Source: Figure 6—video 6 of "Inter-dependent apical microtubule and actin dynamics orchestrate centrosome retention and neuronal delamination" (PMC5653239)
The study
The authors use live imaging of chick embryo spinal cord to study how actin and microtubules behave in the apical end of neuroepithelial cells, and how newborn neurons detach from the ventricular (apical) surface.

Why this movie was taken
It is the drug-treated half of a pair; the partner movie uses water vehicle. A transverse neural tube slice, electroporated at stage HH10-12, was cultured in 20 µM ML-7, used to inhibit acto-myosin constriction, added at the start of imaging. Cells express EMTB-GFP (microtubules, green), Neurog2 with nuclear GFP (nucleus, green; promotes neuronal differentiation) and mKate2-GPI (cell membrane, red). Frames are maximum intensity projections of deconvolved stacks, acquired every 10 min; the printed clock runs from 0 to 380 min. There is a wide merged panel at left and two small panels at right, apparently an enlarged region in merge and in green alone; they carry no labels. Apical and basal sides are not labelled and no scale bar is visible in the frames seen.

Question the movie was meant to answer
How do the microtubule label and the shape of the cell process behave over time when acto-myosin activity is inhibited?

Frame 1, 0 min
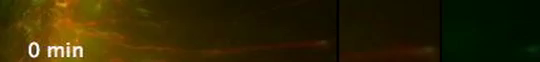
A newborn spinal cord neuron begins life as a slender neuroepithelial cell, held at the ventricle by a thin apical process. Cadherin junctions ringed by actin and myosin join its endfoot to its neighbours, while microtubules in the endfoot associate with the centrosome. From other work in this tissue, Neurog2 promotes neuronal differentiation; myosin-driven constriction of the actin ring then helps to pinch off the apical tip, and the process withdraws toward the cell body. ML-7 inhibits myosin light chain kinase, so it should lower the myosin activation that powers constriction. The experiment asks whether the microtubules and the process can still reorganise without that force.

At drug addition, one cell has a long, continuous process, traced by mKate2-GPI from the crowded, strongly labelled tissue to a distant tip. EMTB-GFP is concentrated at that tip and faint along the adjoining shaft, so microtubules are probably gathered in the endfoot, perhaps around the centrosome. The tip is probably apical and still attached, although the ventricular surface is unmarked and a single frame cannot prove attachment. Neither constriction nor withdrawal is evident, and ML-7 has had no time to act, making this the starting state.

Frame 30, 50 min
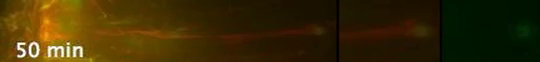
The endfoot is widening rather than pinching in, while the process stays extended. By 20 min the compact EMTB-GFP spot at its tip has spread into a broader patch. It is widest and most diffuse around 40 min, then looks rounder and somewhat better defined at 50 min, and mKate2-GPI shows the membrane just behind the tip flaring too. Microtubules therefore still occupy the endfoot, but over a larger area.

ML-7 has probably begun to lower myosin activation, so the apical actin ring may be relaxing under the pull of neighbouring cells and letting the endfoot spread. Microtubule rearrangement could contribute, and a small change in focus or tilt could exaggerate the widening; without an actin or myosin marker these cannot be separated.

The tip shifts slightly toward the cell-body side, while the crowded tissue there shifts the same way and about three times as far. The tip is therefore not closing on the cell bodies, so the tissue is drifting or stretching and the process is not withdrawing. No abscission is visible.

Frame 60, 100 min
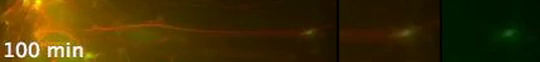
The microtubules in the endfoot are gathering again, while the process stays long and continuous. EMTB-GFP narrows from the diffuse patch at 50 min into a small streak by 60-70 min, then brightens. It looks rounder at 90 min and is a bright, oblique streak at 100 min. This reversal weakens my earlier idea of steady apical relaxation under ML-7; the widening was transient, or partly a focus effect.

Microtubules are probably bundling or clustering around the centrosome, which could proceed with myosin activation reduced. Residual actomyosin constriction could also narrow the endfoot, and without an actin marker, compaction of EMTB-GFP is not proof of it. Refocusing may add to the brightening.

The tip moves toward the cell-body side, somewhat farther than the crowded tissue there. A small labelled spot beside the distal shaft moves by the same amount between 50 and 80 min, however, so the apical region is probably shifting together rather than this process withdrawing past its neighbours. A faint mKate2-GPI strand beyond the tip at 60-70 min could be a neighbour or this cell's own membrane, so the exact apical end remains uncertain. No abscission or clear withdrawal is visible.

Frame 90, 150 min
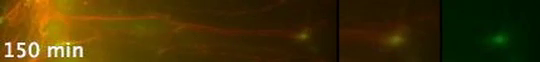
The endfoot keeps remodelling its microtubules without pinching off or withdrawing. EMTB-GFP loosens from the oblique streak into an irregular patch by 110 min and resolves into two touching lobes at 120 min. They merge into a more compact focus at 130 min, which stretches across the process axis at 140 min and is bright and drawn out along the axis at 150 min. This second cycle of spreading and gathering argues against a one-way response to ML-7. Microtubules are probably regrouping around the centrosome, and tilting of the endfoot in projection could contribute; the two lobes alone do not show centrosome splitting or abscission.

The tip moves toward the cell-body side mainly between 120 and 130 min, but features along the shaft shift similarly, so drift remains the simplest explanation. mKate2-GPI gaps at 140 min probably reflect the process leaving focus, since much of the shaft is traceable again at 150 min. Sustained attachment would fit reduced actomyosin constriction, but this interval alone cannot establish it.

A diffuse GFP-positive oval, probably a Neurog2-expressing nucleus, stays beside the shaft about midway along it throughout. It may be this cell's nucleus or a neighbour's.

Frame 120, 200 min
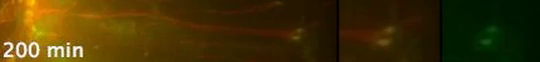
The endfoot's microtubules reorganise from one cluster into two, while the process remains long and shows no clear pinching off. EMTB-GFP stretches obliquely at 160 min and becomes a bar across the process axis at 170 min. It dims at 180 min, then forms two parallel streaks at 190 min, which are separate foci by 200 min. mKate2-GPI still traces the process to its flared tip.

Microtubules are probably spreading toward opposite sides of a broad endfoot. In attached cells of this tissue a centrosome-nucleated wheel of microtubules lines the apical actin cable (PMC7892903), and a wheel seen side-on could give two foci across the axis. That would fit weakened constriction under ML-7, without proving it. Centrosome separation, a forked tip or an overlapping neighbour could also give two foci. A mitotic spindle is unlikely in such a narrow process, far from the cell-body region. The split is clearer than the two touching lobes at 120 min, so the endfoot may repeatedly adopt this arrangement.

The tip shifts toward the cell-body side together with the tissue there, so drift remains likelier than withdrawal. The GFP-positive oval beside the shaft, probably a nucleus, holds its place until 190 min and lies nearer the crowded tissue at 200 min.

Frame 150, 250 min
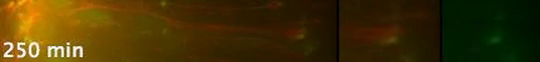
The endfoot keeps rearranging its microtubules while the process stays extended, 250 min into ML-7. The two EMTB-GFP foci merge into one patch by 210 min, part again by 220-230 min, and broaden and dim at 240 min. By 250 min one focus dominates and its partner has nearly vanished. Such repeated joining and parting argues against a single, permanent centrosome split. A loose microtubule array reorganising in a broad endfoot remains plausible, but the loss of one focus could mean disassembly or simply a tilt out of focus.

The tip shifts slightly away from the cell-body side, opposite to withdrawal. mKate2-GPI still reaches the tip and looks broad there at 250 min, without a clear neck or detached fragment. Continued attachment fits impaired constriction, although ML-7's effect cannot be judged without the vehicle partner.

The GFP-positive oval beside the shaft, probably a Neurog2-expressing nucleus, keeps moving toward the crowded tissue, opposite to the tip and several times farther. That is translocation of a nucleus rather than drift, and it proceeds with ML-7 present. The shaft runs along the flank of the oval, so it may belong to this cell, but a neighbour is not excluded.

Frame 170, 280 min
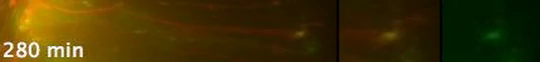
The endfoot gathers its microtubules into one stronger cluster while the tip stays in place. EMTB-GFP broadens at 260 min as a fainter lobe joins the dominant focus, narrows to an oblique streak at 270 min, and is a bright single patch by 280 min. The partner focus that faded at 250 min therefore probably regrouped or refocused rather than disassembled for good.

The membrane behind the tip looks slimmer at 260-270 min but is broad again, though still dim, by 280 min. A focus change therefore explains this better than thinning of the apical process, and no neck, detached fragment or withdrawal is visible. Holding position fits weakened constriction under ML-7 without proving it.

The GFP-positive oval, probably a Neurog2-expressing nucleus, keeps moving toward the crowded tissue until 270 min and is no longer distinct at 280 min. Because the tip stays still, this is not simple whole-slice drift. If the nucleus belongs to this cell, it can probably translocate while the apical tip remains anchored; that link is still uncertain.

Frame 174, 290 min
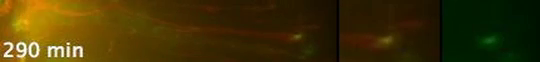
The endfoot keeps its microtubules in a single cluster and its process stays extended, still without pinching off. EMTB-GFP remains a bright, compact oblique patch, so the regrouping seen by 280 min has held for another 10 min, probably as microtubules clustered near the centrosome.

The membrane just behind the tip stays broad and is more clearly labelled by mKate2-GPI. This agrees with the slimmer look at 260-270 min being loss of focus. A broad approach to the tip with no neck fits reduced constriction under ML-7, without proving it.

The tip shifts slightly toward the cell-body side, but the neighbouring GFP-positive patch beside it and the mKate2-GPI strand beyond it move the same way. The apical region is therefore probably shifting together rather than this process withdrawing. The strand lies offset from the EMTB-GFP focus. It could be a neighbour's process or this cell's own membrane, so it is not evidence of a shed apical fragment.

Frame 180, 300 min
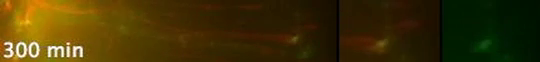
The endfoot reshapes its microtubule cluster without pinching off or withdrawing. The compact EMTB-GFP patch held through 290 min becomes a steeper, somewhat dimmer and less regular oblique streak by 300 min. Microtubules are probably loosening or reorienting again around the apical centrosome, as in earlier cycles, although a small tilt of the endfoot would look similar.

The tip moves slightly toward the cell-body side, but the neighbouring GFP-positive patch and the mKate2-GPI strand beyond it move the same way. The endfoot and its surroundings are therefore probably shifting together, rather than this process retracting past its neighbours. The membrane just behind the tip stays broad and joined to the EMTB-GFP focus, with no visible neck. The middle of the shaft is harder to trace, most likely because it has left focus, so that gap is not evidence of a break.

Five hours into ML-7, sustained extension with active microtubule remodelling still fits impaired constriction, pending comparison with the vehicle partner.

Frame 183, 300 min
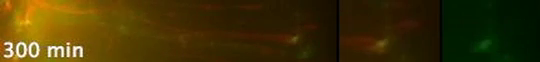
The endfoot, its microtubules and the process show no new change here, because the clock still reads 300 min: this is the same time point held on screen, not another 10 min of biology. EMTB-GFP keeps the same oblique streak at the tip, and mKate2-GPI still traces a broad membrane leading into it, with no neck, detached fragment or withdrawal.

The stillness therefore says nothing about whether the microtubules have stabilised or whether ML-7 is holding the endfoot in place. The evidence remains that of the previous note: five hours into treatment, the process is extended and its microtubules have been reorganising, which fits weakened actomyosin constriction but does not prove it. The next time point will have to show whether the streak compacts again, as in earlier cycles, or keeps loosening.

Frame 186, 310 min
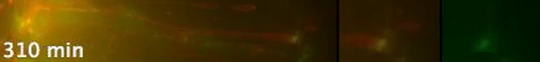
The endfoot holds its place and keeps its microtubules in one cluster, with no pinching off or withdrawal. EMTB-GFP looks slightly shorter and rounder than at 300 min and keeps the same oblique angle; the difference is too small to call a new round of compaction. The loosening suggested at 300 min has at least not continued into a split or a diffuse patch.

The shaft is easier to follow toward the cell-body side, which supports the earlier reading that its gap was loss of focus rather than a break. mKate2-GPI still leads into the tip without a clear neck, and the offset strand beyond it is still visible, only slightly dimmer.

In the crowded tissue, the bright labelled structures change arrangement while the tip stays still. Overlapping cells are probably shifting there, but none can be tied to this process. Continued anchorage remains compatible with reduced actomyosin constriction under ML-7.

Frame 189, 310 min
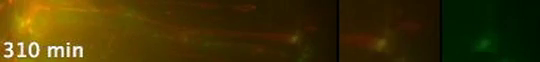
[clock 310 min] The endfoot and its process show no new behaviour here, because the clock still reads 310 min and the same time point is being held on screen. EMTB-GFP remains one compact cluster at the tip, and mKate2-GPI still leads into it without a visible neck, detached fragment or withdrawal.

This stillness adds no evidence that the microtubules have stabilised or that the apical attachment has strengthened. The reading from the previous note stands: a little over five hours into ML-7, the process is still extended after repeated rounds of microtubule spreading and regrouping. That fits weakened actomyosin constriction, but a cell that had simply not yet begun to detach would look the same, so the vehicle partner is needed to tell them apart.

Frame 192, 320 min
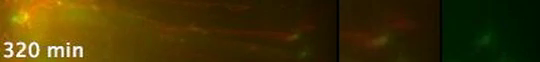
The endfoot is loosening its microtubule cluster again while its process stays extended. EMTB-GFP changes from the compact focus at 310 min into a dimmer, somewhat more oblique and diffuse streak, resembling the start of earlier spreading cycles. Microtubules are probably fanning out or reorienting around the apical centrosome. The neighbouring GFP-positive patch sharpens at the same time, so a shared loss of focus is unlikely, although a tilt of this tip alone could still dim it. mKate2-GPI still runs to the tip without a clear neck, detached fragment or withdrawal.

The offset membrane strand remains visible beyond the tip, and the tip does not move measurably.

In the crowded tissue, scattered bright structures give way to a ring-like profile, perhaps a cell outline or overlapping processes entering focus; nothing links it to this process. Continued microtubule remodelling without detachment still fits reduced actomyosin constriction under ML-7.

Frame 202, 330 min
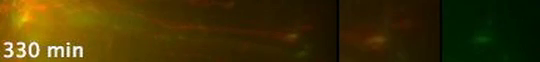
The endfoot gathers its microtubules again and reorients them, while the process stays extended. EMTB-GFP changes from the diffuse oblique streak at 320 min into a narrower, better-defined one lying nearly along the process axis. The loosening at 320 min was therefore short-lived, like the earlier spreading phases. Microtubules are probably bundling parallel to the shaft or regrouping near the centrosome, although a tilt of the endfoot could give the same change.

mKate2-GPI still leads into the tip without a clear neck or detached fragment, and more of the shaft can be followed toward the crowded tissue. The tip shifts slightly toward the cell-body side, as does the neighbouring GFP-positive patch, so shared tissue movement is likelier than withdrawal.

The ring-like profile in the crowded tissue has gone, so it was probably a cell outline or overlap passing through focus. Microtubule remodelling without visible detachment remains compatible with reduced constriction under ML-7.

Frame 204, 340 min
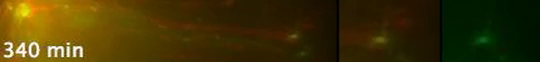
The endfoot concentrates its microtubules further and stays in place, with its process still extended. EMTB-GFP is brighter and more compact than the narrow streak at 330 min, so the regrouping after the loosening at 320 min has continued for another 10 min. Microtubules are probably clustering around the apical centrosome again, although the tip coming into better focus would also brighten it. A compact cluster is not evidence of apical constriction without an actin marker.

The tip barely moves, and mKate2-GPI still runs along the shaft into it without a visible neck, detached fragment or withdrawal. Nearly six hours into ML-7, this still fits reduced actomyosin constriction without proving it.

In the crowded tissue, a structure carrying both GFP and mKate2-GPI becomes a brighter, rounder patch. It may be a labelled cell body moving into focus or overlapping another cell; rounding for division is possible, but one frame cannot show it and nothing ties it to this process.

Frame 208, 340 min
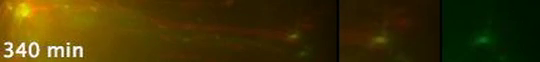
[clock 340 min] The endfoot and its process show no new behaviour, because the clock still reads 340 min and the same time point is being held on screen. EMTB-GFP remains a compact cluster at the tip, and mKate2-GPI still traces the shaft into it without a visible neck, detached fragment or withdrawal.

The stillness therefore does not show that the microtubules have settled after regrouping from the loosened state at 320 min, nor that ML-7 is holding the tip in place. The rounder labelled patch in the crowded tissue is also unchanged, so whether it is a cell rounding up or one passing through focus stays open until the next time point. The process is still extended nearly six hours into treatment, which fits weakened actomyosin constriction but would look the same in a cell that had not yet begun to detach.

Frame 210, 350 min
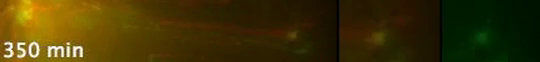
The endfoot loosens its microtubule cluster but keeps it at the tip, and the process remains extended. EMTB-GFP changes from the bright, narrow streak along the process axis at 340 min into a dimmer, rounder focus covering about twice the area. Microtubules are probably dispersing around the centrosome, as after earlier compactions. The neighbouring GFP-positive patch also dims and changes shape, however, so a shared focus shift could account for part of this.

The tip barely moves, and the shaft can still be followed by mKate2-GPI to near the tip, with no visible neck, detached fragment or withdrawal. Continued anchorage nearly six hours into ML-7 remains compatible with weakened constriction.

In the crowded tissue, the rounded patch from 340 min breaks up into a dimmer, irregular shape. This weakens the suggestion of a cell rounding for division; overlapping labelled cells shifting or passing through focus is likelier, and none can be tied to this process.

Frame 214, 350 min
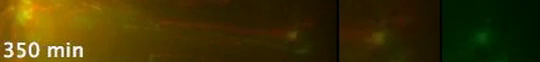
The endfoot and its process show no new behaviour here, because the clock still reads 350 min and the same time point is being held on screen. EMTB-GFP stays as one soft, rounded focus at the tip, and mKate2-GPI still traces the shaft to near it, with no visible neck, detached fragment or withdrawal.

The hold cannot show whether the loosening since 340 min is the start of another spreading phase or only a focus shift shared with the neighbouring GFP-positive patch. It also adds no evidence that the apical attachment is stable. The reading so far stands: nearly six hours into ML-7, the microtubules have spread and regrouped repeatedly while the process stayed extended. That would fit microtubule remodelling continuing with actomyosin constriction weakened, but a cell not yet ready to detach could look the same.

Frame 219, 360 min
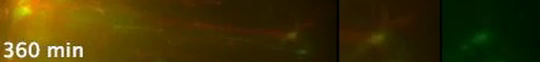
The endfoot stretches its microtubule cluster out again while the process stays extended. EMTB-GFP changes from the soft, rounded focus at 350 min into an oblique streak, with a fainter second focus on its cell-body side. The loosening has therefore become another rearrangement. Microtubules are probably spreading across a broad endfoot or reorienting around the centrosome. The second focus lies off the line of the shaft traced by mKate2-GPI, and a faint GFP-positive process alongside the shaft points toward it, so a neighbour may produce it; it is not clear evidence of microtubules moving down the process. The nearby GFP-positive patch sharpens at the same time, so refocusing may contribute.

The tip barely moves, and mKate2-GPI still leads into it without a visible neck, detached fragment or withdrawal. Six hours into ML-7, this remains compatible with weakened constriction.

In the crowded tissue, the irregular labelled shape becomes compact and bright again, which favours overlapping cells or focus changes over rounding for division.

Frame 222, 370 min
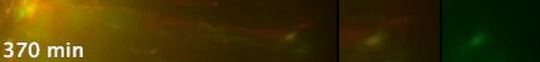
The endfoot draws its microtubules back into one oblique cluster and stays in place, with its process still extended. The faint second EMTB-GFP focus seen on the cell-body side at 360 min is no longer distinct, leaving a streak at the tip with only a dim haze on that side. Microtubules may have regrouped around the centrosome. A GFP-positive process beside the shaft sharpens in this frame, however, and points toward where that focus lay, so the focus could have belonged to a neighbour. Its disappearance gives no support to microtubules moving down the process.

mKate2-GPI still leads toward the tip, which barely moves, and shows no clear neck, detached fragment or withdrawal. Just over six hours into ML-7, remodelling without visible detachment remains compatible with weakened constriction.

In the crowded tissue, the compact patch separates into a mostly GFP-positive area beside one carrying more mKate2-GPI. This favours overlapping cells shifting or passing through focus over one cell rounding for division, and neither area can be tied to this process.

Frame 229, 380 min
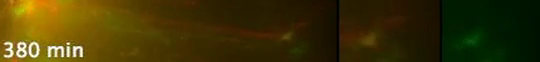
The endfoot reshapes its microtubules only slightly at the last time point, while the process remains extended. EMTB-GFP changes from the oblique streak at 370 min into a marginally broader, roughly triangular patch of similar brightness, with an arm still pointing along the old axis. Microtubules may be fanning out a little around the centrosome, but the change is too small to count as another spreading phase, and a tilt of the endfoot could look similar.

mKate2-GPI traces the distal shaft more clearly into this patch, without a visible neck or detached fragment. The tip shifts slightly toward the cell-body side, but the strand beyond it and the neighbouring GFP-positive patch move the same way by a similar amount, so shared tissue movement is likelier than withdrawal.

Over 380 min in ML-7, this endfoot repeatedly spread and regrouped its microtubules without visibly detaching. In the vehicle partner, one process pinched off around 300 min on the same clock and withdrew. The contrast fits impaired apical constriction under ML-7, with microtubule remodelling continuing. Actomyosin was not imaged, however, and one cell in each condition cannot show whether this cell would otherwise have detached.

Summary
A newborn spinal cord neuron keeps an apical process at the ventricle until its endfoot is pinched off. From other work in this tissue, actomyosin constriction helps drive that release, alongside microtubule and centrosome reorganisation (PMC7892903). ML-7 should lower the myosin activation behind it.

At 0 min the process was extended, with EMTB-GFP gathered at its presumed apical endfoot. The microtubules then spread and regrouped repeatedly. They formed a broad patch by 40 min, a bright streak by 100 min, two touching lobes at 120 min and one focus by 150 min. Two foci lay apart across the endfoot at 190-200 min and again at 220-240 min, and one dominated at 250 min. A compact cluster at 280-290 min loosened by 320 min, re-formed by 340 min, loosened at 350 min and stayed an oblique streak to 380 min.

mKate2-GPI showed the process extended throughout, despite intermittent gaps, without a clear neck or detached fragment. The tip came to lie nearer the cell-body side, but the crowded tissue moved at least about as far overall, so the process did not clearly shorten. A GFP-positive oval, probably a nucleus, lay beside the shaft until 190 min and then moved toward the crowded tissue.

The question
This movie answers the question for one cell. With acto-myosin activity inhibited, EMTB-GFP remained at the tip but kept changing arrangement, as at 40, 200, 280-290, 320, 340 and 350 min. It compacted at times, without lasting constriction. The process stayed long, with a broad tip and no visible abscission or withdrawal, seen best at 0, 250, 290, 310 and 380 min.

The vehicle partner looks different. There EMTB-GFP condenses into a small bright spot at the tip, two spots lie one behind the other along the process at 240-260 min, and from about 300 min the process parts from a small apical fragment and withdraws. A further ML-7 movie from the study, with membrane and centrosome labels, shows processes still extended at 610 min, one with a swollen tip.

This fits microtubule remodelling continuing while apical constriction is impaired. It does not prove that ML-7 blocked detachment here: one process was followed, actin and active myosin were not imaged, and a cell not yet ready to detach could look the same.

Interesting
1. The microtubules sometimes formed two foci across the endfoot (190-200 and 220-240 min), unlike the two spots along the process in the vehicle cell. Attached endfeet carry a wheel-like microtubule array along the apical actin cable (PMC7892903), and such a wheel seen side-on, kept open without constriction, could explain this; centrosome movement or tilt could too. EMTB-GFP brightness did not follow the sharpness of the shaft or of the neighbouring patch, so a shared focus change is an unlikely main cause. I am moderately confident of the changes, less so of their cause. Faster, en face imaging with a centrosome marker, with and without ML-7, would test it.

2. Between 290 and 380 min the tip, the neighbouring GFP-positive patch and the strand beyond shifted together toward the cell-body side, while the crowded tissue barely moved. The apical surface may be relaxing or the slice deforming. The shared shift is fairly clear; its cause is uncertain. A ZO-1 junction marker and fixed tissue landmarks would separate surface movement from process shortening.

3. The GFP-positive oval moved about a quarter of the traced process length toward the crowded tissue between 190 and 270 min, while the tip moved slightly the other way and the tissue itself moved much less. If it is this neuron's nucleus, translocation continued with the tip anchored and ML-7 present. The movement is clear; the link to this cell is uncertain. Sparse labelling with a separate nuclear colour, tracked in three dimensions, would test it.

